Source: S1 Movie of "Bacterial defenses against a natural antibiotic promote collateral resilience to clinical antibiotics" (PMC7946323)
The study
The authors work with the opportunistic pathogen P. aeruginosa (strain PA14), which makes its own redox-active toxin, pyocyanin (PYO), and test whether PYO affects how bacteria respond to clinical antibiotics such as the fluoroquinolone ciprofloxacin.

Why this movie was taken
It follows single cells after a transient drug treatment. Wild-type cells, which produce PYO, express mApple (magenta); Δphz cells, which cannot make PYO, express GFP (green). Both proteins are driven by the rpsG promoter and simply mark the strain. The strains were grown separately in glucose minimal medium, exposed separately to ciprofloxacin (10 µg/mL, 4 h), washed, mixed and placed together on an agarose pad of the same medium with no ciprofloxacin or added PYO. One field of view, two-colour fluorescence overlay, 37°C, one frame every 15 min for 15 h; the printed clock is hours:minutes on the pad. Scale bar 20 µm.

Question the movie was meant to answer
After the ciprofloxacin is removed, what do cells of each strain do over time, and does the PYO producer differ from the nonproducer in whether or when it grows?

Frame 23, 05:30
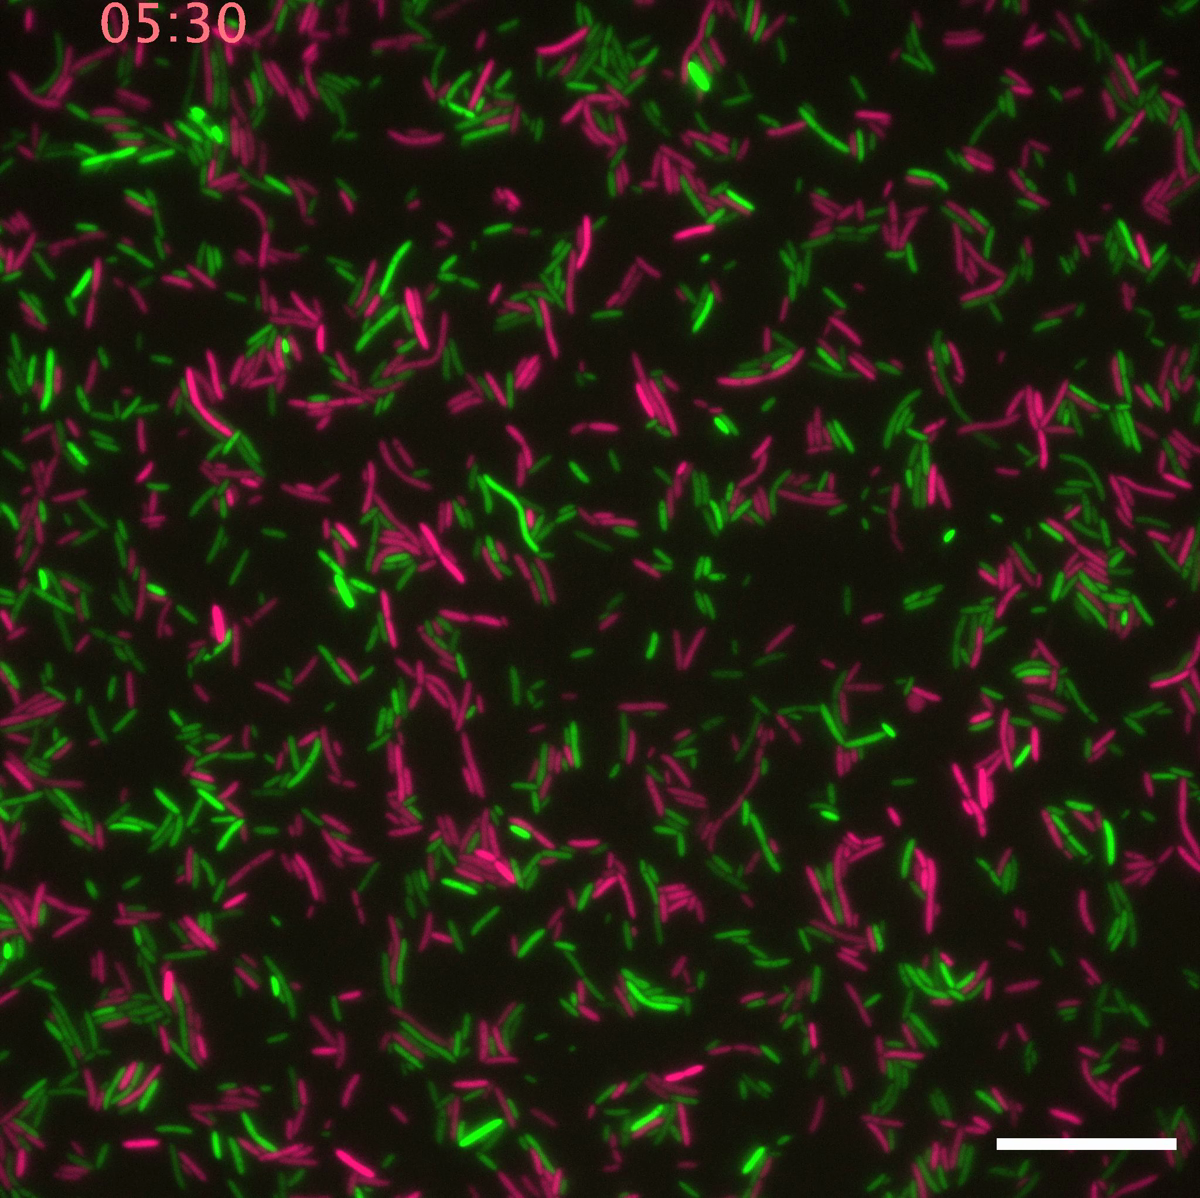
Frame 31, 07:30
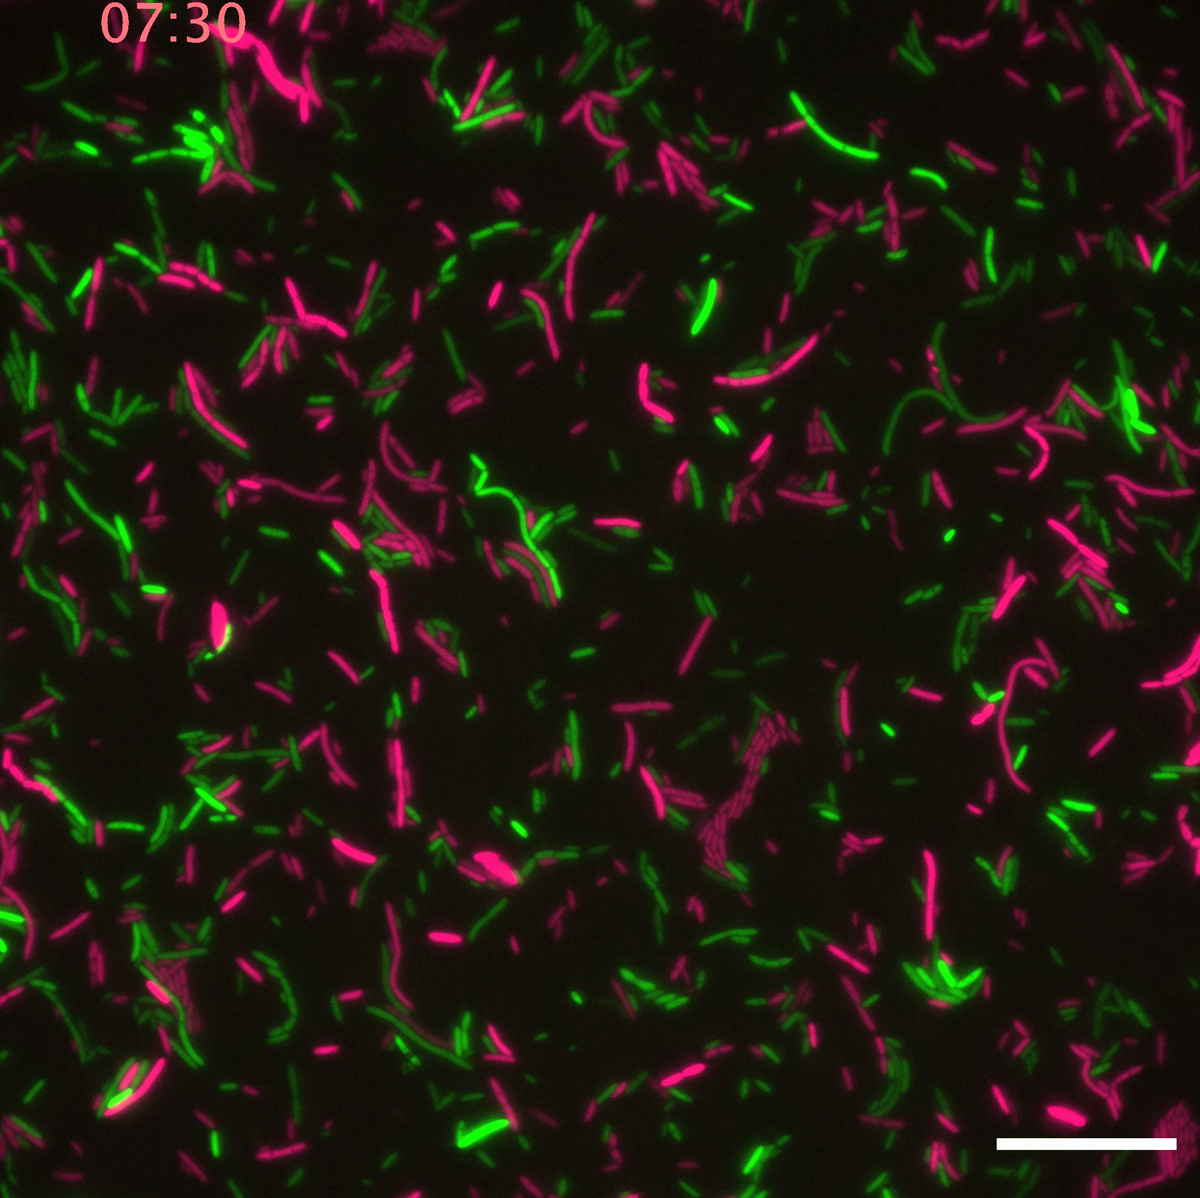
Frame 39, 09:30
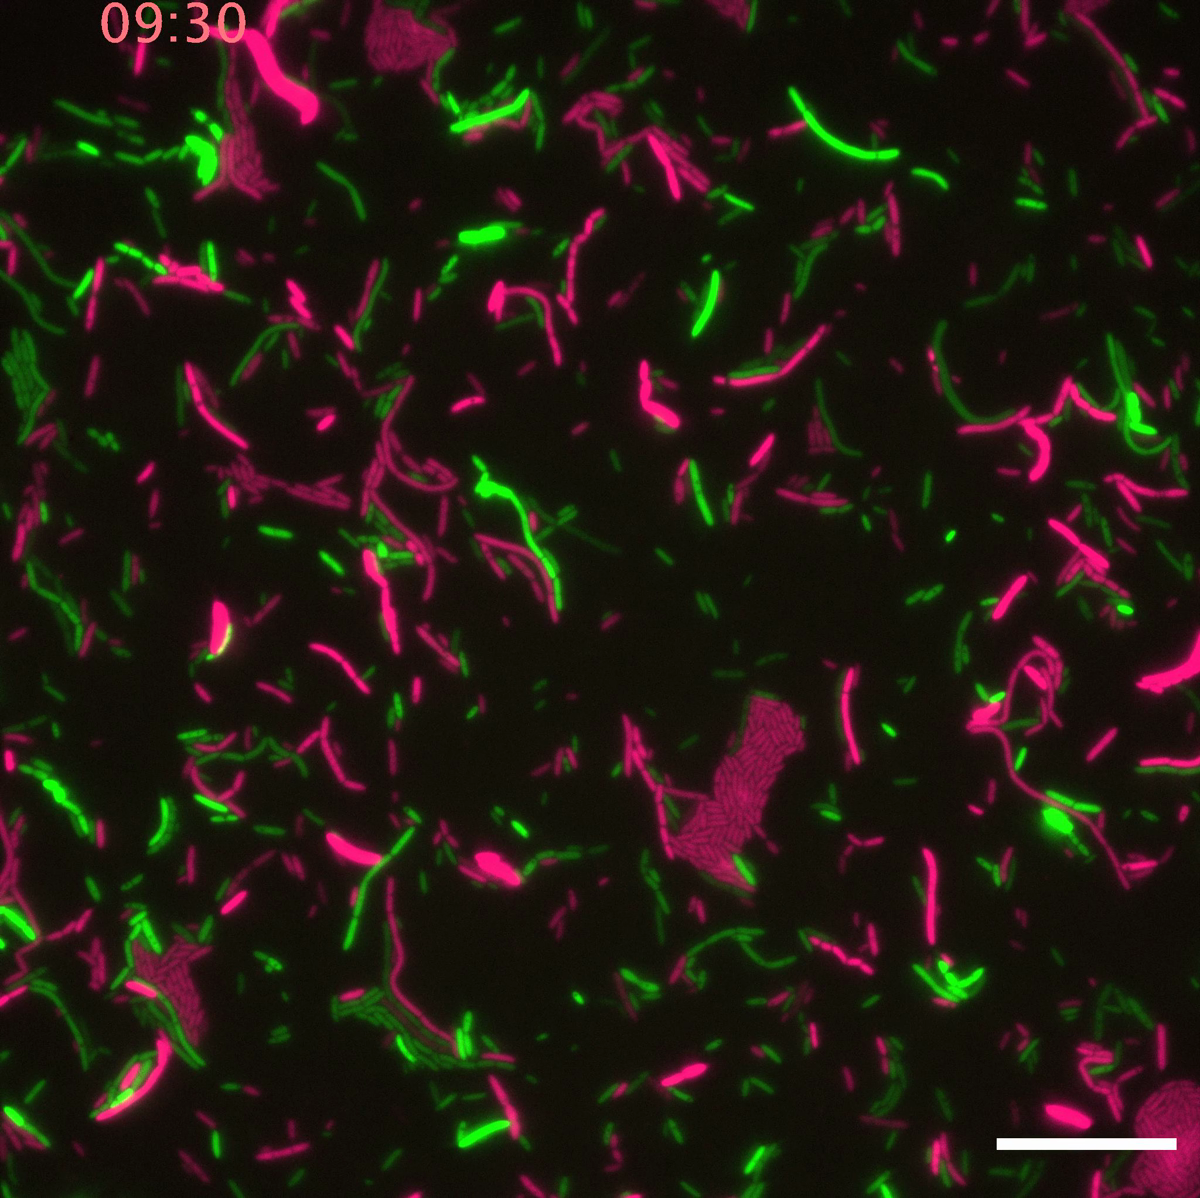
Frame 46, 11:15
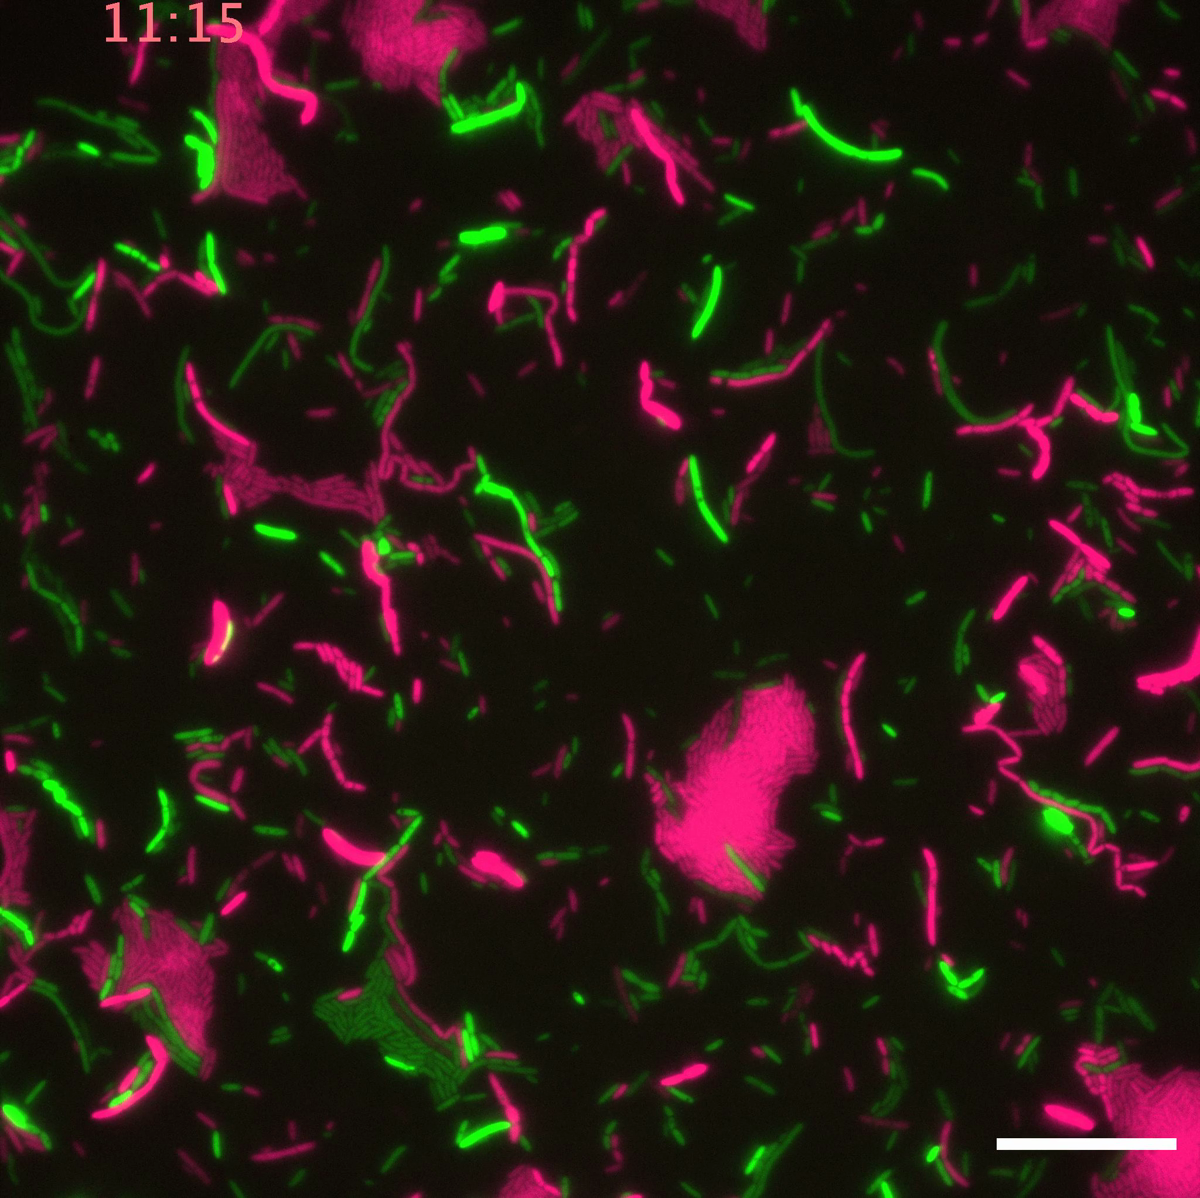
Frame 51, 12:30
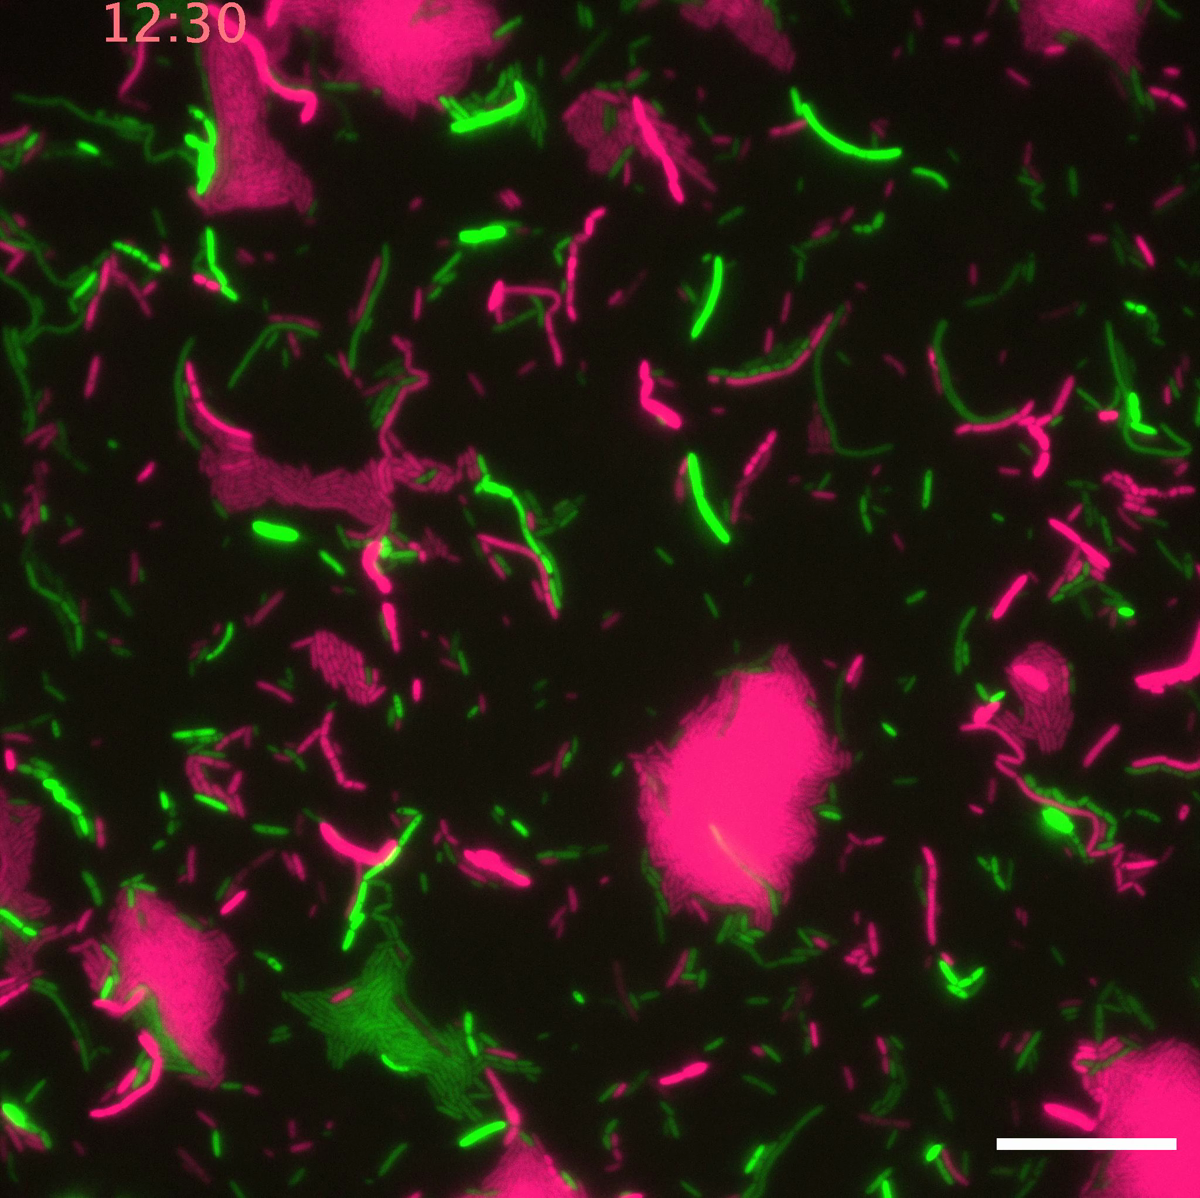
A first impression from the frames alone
Dim, thin filaments found the colonies; bright, thick ones stay arrested or burst, so filament state may predict fate before division resumes. Frames: the central founder is already a thin, mApple-dim filament by about 05:30, before it is a colony, and the main Δphz founder is also long and GFP-dim. Bright thick filaments close by, such as the straight wild-type one right of the central colony, stop lengthening and vanish many hours later. I see no clear case of a very bright thick filament becoming a colony. Inference: marker concentration reports the balance of protein synthesis and volume growth, so low brightness during filamentation marks cells whose growth stays balanced, while brightness marks stalled volume growth. Earlier notes read dimness as a result of colony growth; here it seems to come before septation.

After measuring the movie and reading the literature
Filament brightness does not foretell which cells recover
After ciprofloxacin, some filaments that regrow are dim but three of five individually followed founders were brighter than most of their neighbours before dividing, so a dim filament is not a requirement for founding a colony.

The first reader proposed that thin, dim filaments found the colonies and thick, bright ones fail, so filament state predicts fate before division resumes. The test this needs came out against it, though with few founders. At 06:00, nine wild-type founders do not differ significantly in brightness from 196 non-founders (AUC 0.63, interval 0.43-0.82, p = 0.19); five followed as individual filaments give 0.46. Three Δphz founders give 0.42. SOS state, raw intensities and other fields cannot be tested here.

One example is right. The central wild-type founder is narrow and dim before visible septation, although by 05:15-05:45 it already carries short cells at both ends. Its straight bright neighbour stops lengthening and disappears by frame 53, as described.

The other named founders are not dim. The right-hand loop reads about 170, roughly the 80th percentile, and is seen dividing at about frames 37-41; its colony also includes neighbouring cells. The Δphz founder is at the 65th-68th percentile for its strain. In all, three of five individually followed wild-type founders exceed the 70th percentile at frame 29, before visible division. The clearest, at (347,668), brightens from 51 until display saturation, matching the doomed straight filament as far as the display allows, then constricts, divides and forms a colony that fades to 71. So low brightness is not required, and a very bright filament can recover.

What is not shown matters too. Five of nine founders are in the dimmest third, and bright cells were lost slightly more often by frame 37 (21/66 against 15/63 wild type), so a modest bias is not excluded. My own first explanation, that marker builds up while division waits and drops only afterwards, is not general: of six followed founders, two brightened, two stayed level, and two (loop and Δphz) dimmed before visible division. Why brightness varies is therefore untested.

Brightness and width are nearly unrelated in unsaturated cells, so 'bright and thick' is not one state. Two grossly swollen filaments (14-18 px) did not visibly recover, but I chose them by eye.

The source paper plots strain-level area and lag only (S5 Fig is irrelevant). The nearest opened paper, on E. coli recovering from ofloxacin, found no consistent difference between persisters and non-persisters in SOS-reporter level or elongation (PMC6414640). What is left is a similar negative for a constitutive marker, in one field of one movie.

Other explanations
(a) A modest real dim bias among WT founders: for, 5 of 9 in the dimmest tertile, AUC 0.63; against, interval spans 0.5, AUC 0.46 in the 5 individually followed, and no Δphz bias in 3. About 20%. (b) Extreme swelling marks failure: two fat filaments picked by eye have FWHM 18.2 (WT) and 14.0 px (Δphz) against 7.0-8.1 in isolated WT founder measurements and 7.5-8.0 in the Δphz founder; neither was seen to found a colony. Saturation and blur inflate width and n = 2; untested statistically, about 35%. 'Bright and thick' is not one state: in unsaturated straight cells rho is -0.10 to 0.15, although across all WT cells, saturated included, it is weakly positive (0.18-0.27). (c) Thinness alone: (347,668), loop and central sit at the 5th-16th width percentile, but top-middle 59th and middle-left 38th; about 15%. (d) Display, blur and crowding: background stable, drift mostly under 1 px, cannot explain an unsaturated 51 to 201 rise; saturation does hide differences at the top.

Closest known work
Nearest, opened: PMC6414640, E. coli recovering from ofloxacin. Persisters filament, divide and form microcolonies; non-persisters stop growing and most lose fluorescence abruptly; 5 persisters and 25 non-persisters showed 'no consistent distinguishing feature' in PrecA-GFP level or elongation. Same: filamentous founders, emptying of doomed filaments, no brightness rule. Differs: species, drug and an SOS reporter instead of an rpsG-driven strain marker. Left as new: only the same negative for that constitutive marker in P. aeruginosa, in one field. Also opened: PMC10896071 (P. aeruginosa, levofloxacin, imaged during treatment, no regrowth fates) and PMC10410211 (E. coli, ciprofloxacin, survival time with nucleoid length and misfolded-protein clearance). Abstract only: PMC2377270 (GFP diluted by division).

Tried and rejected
The 'coil' at (1085,1070), counted as a founder in a check, was dropped: it constricts but stays bright and its neighbour colony overruns it. With it the 06:00 AUC was 0.61, p = 0.23. Object width was rejected because merged neighbours inflate it (it even gave 'founders thicker', p = 0.0036, frame 21); loop FWHM of 12.5 at frame 25 is likewise contaminated, and frame 29 is used. The loop colony also contains a neighbouring WT group, so it is mixed, though the loop's own division is seen. An automated 'bright object overlaps a colony at 15:00' list was rejected because colonies expand over bystanders. Brightness versus later elongation: no negative rank correlation in 14 strain-interval tests, a few weakly positive, but linking is by overlap and the growth cap excludes the fastest. Loss by frame 37, dim/mid/bright: WT 15/63, 16/66, 21/66; Δphz 18, 14, 23 of 66: slightly more loss among bright cells, which leans towards the first reader but was not tested. Edge-cut colonies and other late small Δphz patches were not traced. Positive check: the same trace puts the visibly bright straight filament at the 93rd-94th percentile at frames 23-25.

